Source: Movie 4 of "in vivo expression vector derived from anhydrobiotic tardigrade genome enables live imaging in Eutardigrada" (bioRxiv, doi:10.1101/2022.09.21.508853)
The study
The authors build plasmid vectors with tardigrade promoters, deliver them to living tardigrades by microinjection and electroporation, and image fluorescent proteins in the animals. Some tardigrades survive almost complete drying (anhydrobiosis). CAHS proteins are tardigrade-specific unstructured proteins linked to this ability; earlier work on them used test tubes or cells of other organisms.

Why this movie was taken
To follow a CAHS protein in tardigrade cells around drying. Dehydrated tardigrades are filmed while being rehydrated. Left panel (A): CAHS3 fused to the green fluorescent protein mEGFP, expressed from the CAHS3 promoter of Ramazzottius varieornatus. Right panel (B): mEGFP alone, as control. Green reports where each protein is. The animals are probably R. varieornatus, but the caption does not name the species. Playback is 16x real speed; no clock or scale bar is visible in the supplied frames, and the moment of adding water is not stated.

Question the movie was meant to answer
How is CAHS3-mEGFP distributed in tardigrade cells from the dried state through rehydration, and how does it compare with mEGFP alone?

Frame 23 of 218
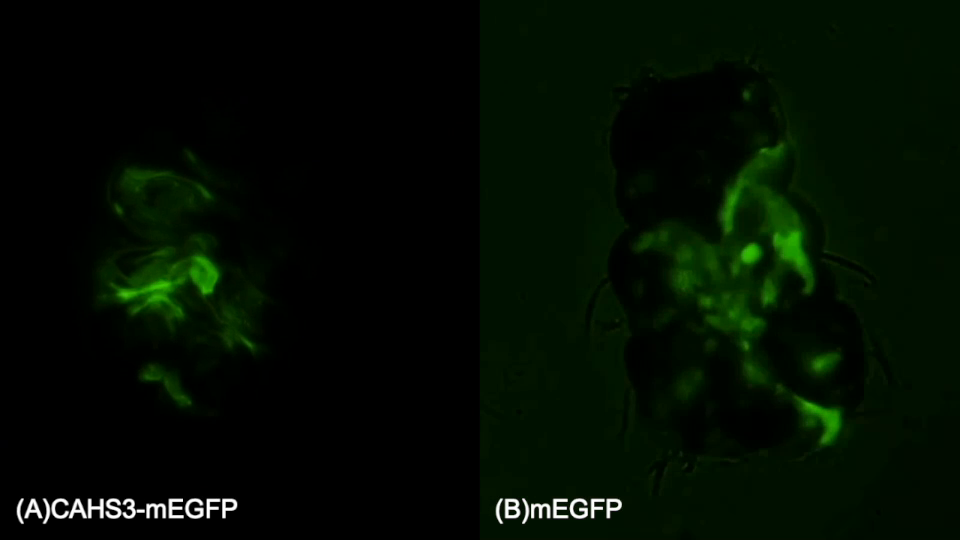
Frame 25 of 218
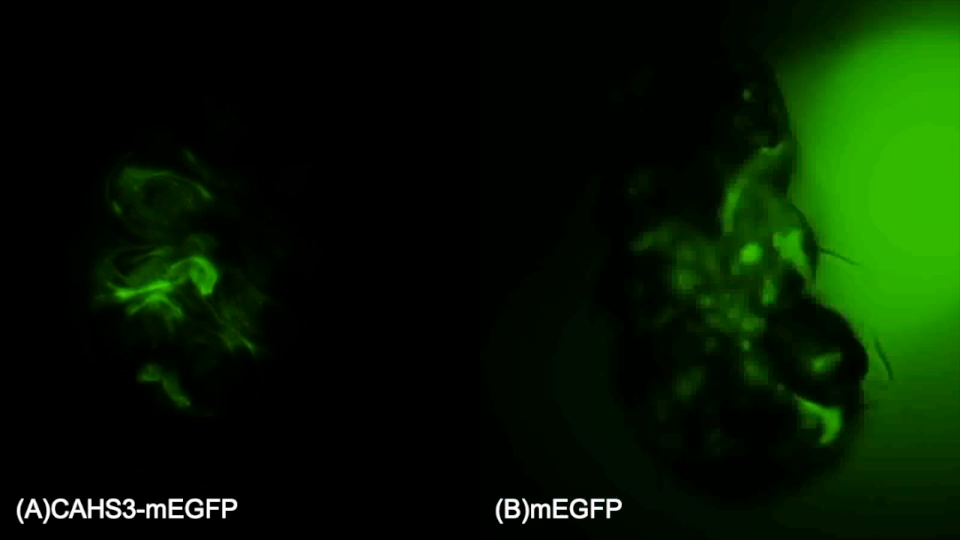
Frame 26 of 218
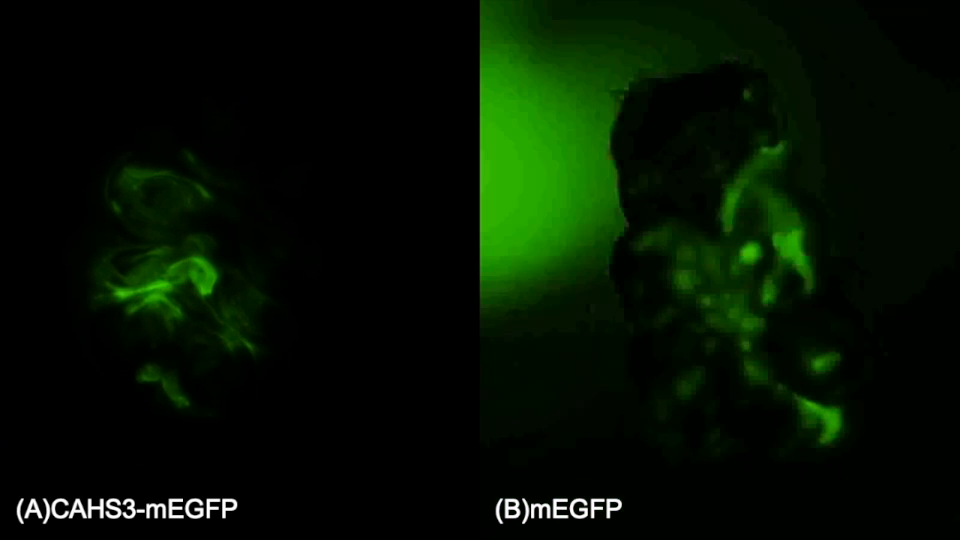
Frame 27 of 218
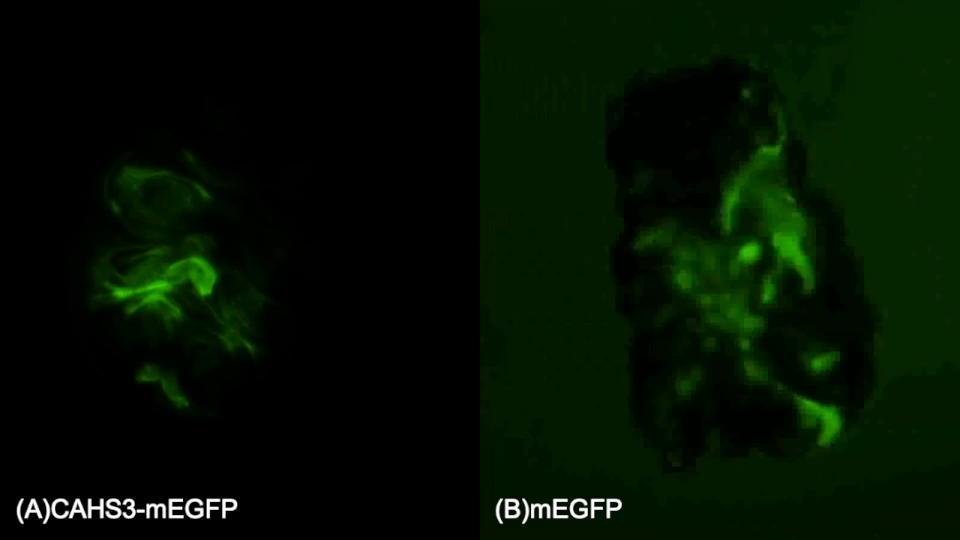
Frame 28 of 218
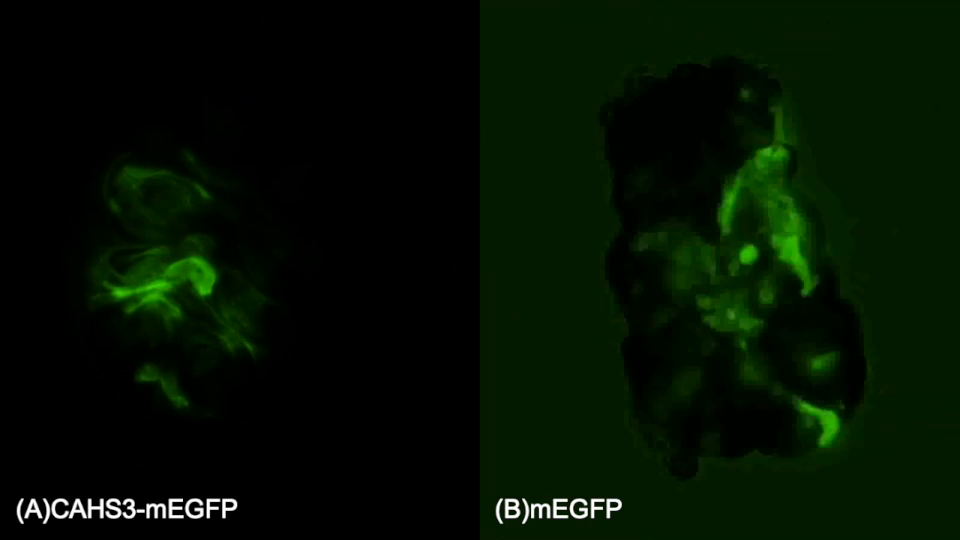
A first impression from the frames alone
CAHS3-mEGFP strands are prominent just after wetting and become fewer and lower in contrast while a diffuse glow builds beside them. Seen: long curved strands emerge as the blur clears (frames 13-23), keep their paths through the first swelling (frames 23-44), and are fewer and softer by frames 112-123 beside a brighter haze. The mEGFP control mostly shows broad filled sheets at comparable early stages. Established: CAHS3 forms reversible filaments in stressed cultured cells. Inference: these may be CAHS3 bundles that survive drying and partly disperse after water uptake, in an animal rather than in cultured cells. Folded epidermis, cell edges and focus are serious alternatives, because part of the contrast loss happens within about two frames and part returns suddenly near frame 184.

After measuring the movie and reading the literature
Green strands fade mostly when focus shifts
In one reviving dried tardigrade, green strands of a labelled protective protein are really visible, but their clearest fading happens in two frames across the whole animal, as a focus jump would do, and the best-resolved strand continues the edge of a skin cell, so the movie does not show protein fibres dissolving.

A dried tardigrade is crumpled, with thin plate-like skin cells folded and partly seen edge-on. The question is whether green strands in the CAHS3-mEGFP animal are protein fibres that disperse when water returns. The tests that would decide this, a z-stack, a membrane marker and a second colour in the same cell, cannot be run on this movie. It holds one animal per construct.

Strands are seen. They clear from an early blur and keep their paths during first swelling. Shorter strands precede that blur. Brightness cannot be followed across frame 45, where the panel halves at once, so ridge signal was divided by intensity.

The clearest fading is abrupt. Contrast is nearly flat over frames 88-107 and falls within frames 109-112 in all 4 regions measured, including a strand-free lower patch. Blurring the earlier frame predicts the later strand contrast in 3 of 3 strand regions, for two frame pairs; it mispredicts the patch and fails for two other refocus pairs. During a refocus at frame 134 the earlier fine pattern partly returns in 2 of 3 strand regions, for one frame, but not in the fan. Haze brightens by 19% in one fixed region over frames 95-109 without loss of fan or left strands, while a nearby region shows no rise.

Not everything fits focus alone. Left and top strands lose contrast slowly, though the patch does too. After frame 135 contrast stays low while the cell edge is sharp, and by frame 200 the old pattern is gone. Unfolding and movement could do this; so could slow dispersal. The cause is untested.

What the strands are is inference. In frame 184, the best-resolved view, one arc runs from the left, along the lower margin of the bright cell, and on beyond it. That is one strand in one frame; the fan was not traced to any margin. The mEGFP control shows arcs in one place, and mEGFP alone gives bright curved lines in Figures S4B and S5C. CAHS3 held at folded membranes, suggested by the authors under salt, could add to the lines.

The source cites Movie 4 for seeing no filaments and warns about compression. In print, antibody staining later showed CAHS3 filaments in desiccated cells, while the authors found a mesh with mEGFP alone. Filaments that disperse are known in cultured cells.

Verdict: strands confirmed; the main fading is most likely focus and geometry (0.8); filament dispersal is not supported, but not excluded (0.07).

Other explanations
A. CAHS3 bundles that survive drying and partly disperse after water: 0.07. For: antibody filaments of CAHS3 in desiccated tardigrade cells (PMC10691217), rapid dispersal in cultured cells (PMC9592077), slow residual loss and no lasting recovery here. Against: the largest loss is simultaneous in a strand-free patch and part returns on refocus.
B. CAHS3 enriched along membranes of folded cells, as proposed for 0.1 M NaCl (Figure S4A): 0.2 as a contributor to the lines; cannot be separated from light path through an edge-on sheet.
C. Muscle or other elongated cells: 0.1 for the fan; promoter reported as mainly epidermal.
D. Exposure or display change: certain at frame 45 (A) and 85-86, 205 (B), but normalised fan contrast barely moves at 45 (0.063 to 0.062), so not the main cause of fading. These explanations overlap and need not sum to 1.

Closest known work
Nearest: PMC10691207 (opened), same authors: mEGFP alone gives a mesh-like structure in a desiccating epidermal cell, ascribed to vesicles and compaction. Same promoter and same warning; differs in being drying and in fine mesh, not long strands.
PMC10691217 (opened): endogenous CAHS3 diffuse in hydrated and filamentous in desiccated epidermal and storage cells by antibody. Fixed sections, no rehydration course.
PMC9592077 (opened by passages): reversible CAHS3-GFP filaments in cultured human cells, GFP alone not. Not in animals.
Seen in search, not opened: PMC8569203, PMC11156355. PMC9945988, published version of the source, is not in the open collection.
Left as new: only a description of strands and focus steps in one movie; no new biology shown.

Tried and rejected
Raw brightness: exposure step at 45. Cell-edge sharpness as sole focus measure: correlates only 0.33-0.48 with strand contrast, since depths differ; the lower patch correlates 0.81-0.92. Blur model on 82-84 and 184-182: failed, reported as against. Claim from my first draft that strands simply recover at 134: narrowed, because recovery is one frame long and absent in the fan. Comparing ridge amounts between panels: rejected, because magnification, transmitted light and exposure differ.

